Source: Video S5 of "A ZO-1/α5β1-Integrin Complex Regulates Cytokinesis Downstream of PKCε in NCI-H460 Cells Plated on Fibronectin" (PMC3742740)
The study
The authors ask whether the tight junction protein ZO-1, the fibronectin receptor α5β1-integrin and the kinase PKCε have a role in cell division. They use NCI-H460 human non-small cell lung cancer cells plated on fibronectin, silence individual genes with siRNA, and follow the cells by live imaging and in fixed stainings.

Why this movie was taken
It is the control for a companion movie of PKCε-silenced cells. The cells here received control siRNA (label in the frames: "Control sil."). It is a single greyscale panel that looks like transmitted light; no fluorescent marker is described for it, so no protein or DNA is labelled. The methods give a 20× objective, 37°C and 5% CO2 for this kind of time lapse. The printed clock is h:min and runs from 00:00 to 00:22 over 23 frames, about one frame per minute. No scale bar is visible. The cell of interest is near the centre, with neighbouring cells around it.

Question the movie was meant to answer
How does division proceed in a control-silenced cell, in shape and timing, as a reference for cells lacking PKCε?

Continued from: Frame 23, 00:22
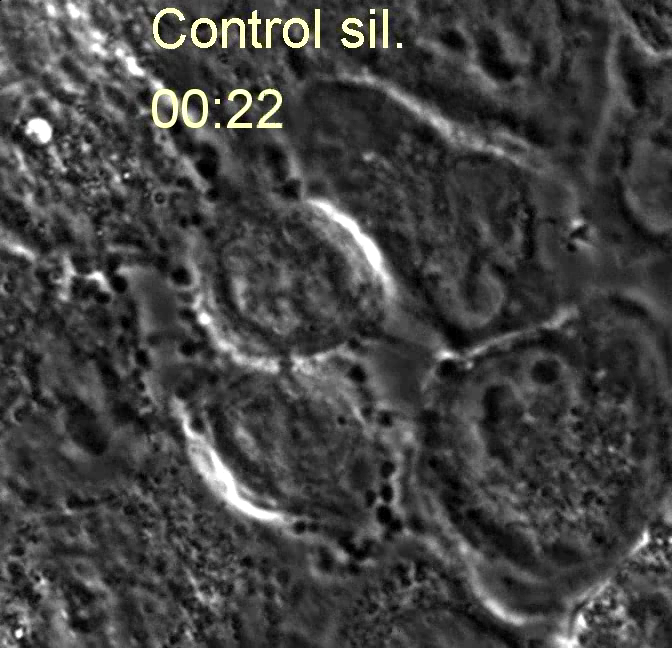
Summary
A lung cancer cell divides by coupling chromosome separation to contraction of its equatorial cortex, then begins to re-spread while the daughters are still joined. At 00:00 it is rounded among flatter neighbours, with no visible nuclear outline. By 00:02 two chromosome sets are probably parting; they separate quickly to 00:04 and hardly at all after 00:05. The equator kinks at 00:04, is clearly indented on one flank at 00:05, and folds in evenly from both sides at 00:06. Ingression is fastest from 00:06 to 00:08, when the waist loses about half its width. Two round lobes share a short neck at 00:10 and a narrow, nearly central bridge by 00:11–00:12, which then keeps its width. In animal cells generally, midzone signals activate RhoA and an actomyosin ring supplies this force; neither is labelled here. The chromosome masses fade between 00:10 and 00:13, which fits telophase, though focus drifts. From about 00:16 the margins become active, with dark round bodies that are probably blebs and a thin sheet filling part of the gap to the neighbours, while the bridge persists to 00:22.

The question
The movie answers the question clearly for furrowing and partly for division as a whole. This control cell furrows about three minutes after recognisable anaphase (00:02 to 00:05), becomes evenly two-sided at 00:06, and reaches a narrow bridge six to seven minutes after the first clear indentation (00:11–00:12). The daughters are rounded, similar in size and still joined at 00:22. Mitotic entry, metaphase duration, exact anaphase onset and abscission are not captured, and neither nuclear reassembly nor full re-spreading is established. In the study's other control movie, sampled every ten minutes, daughters also re-spread while a bridge still joins them. In its PKCε-silenced movie, one cell furrows but its lobes still touch broadly, without a distinct narrow bridge, about 14 minutes after indentation. That contrast is suggestive, but single cells give no measure of variation.

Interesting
First, the furrow leads on the flank facing the right-hand neighbours: the other side has moved about half as far at 00:05. Both advance about equally from 00:08, and the leading flank supplies somewhat more than half of the total closure. Uneven adhesion could delay one side, or the ring could assemble unevenly. I am confident of the asymmetry, not its cause. Imaging myosin II and adhesions in many cells, or on isolated cells and patterned fibronectin, would test this.

Second, as the furrow withdraws, fine strands span a clear gap to the neighbours (00:05–00:14), and a thin sheet then fills the upper part of that gap along one strand (00:15–00:20). The upper daughter could be re-spreading along its retraction fibres, or a neighbour's lamella could be moving in. I am fairly sure the sheet is real, but unsure whose it is. Mosaic membrane labelling with an integrin reporter would show its owner.

Third, round dark bodies appear beside the lower daughter from 00:09–00:10, become large at 00:16 and then remodel every minute. Their halos and quick turnover fit blebs, perhaps relieving pressure as the cortex relaxes; dense organelles are possible and fluid vesicles less likely. My confidence is moderate. A membrane label with an actin reporter, with focus held constant, would separate these.

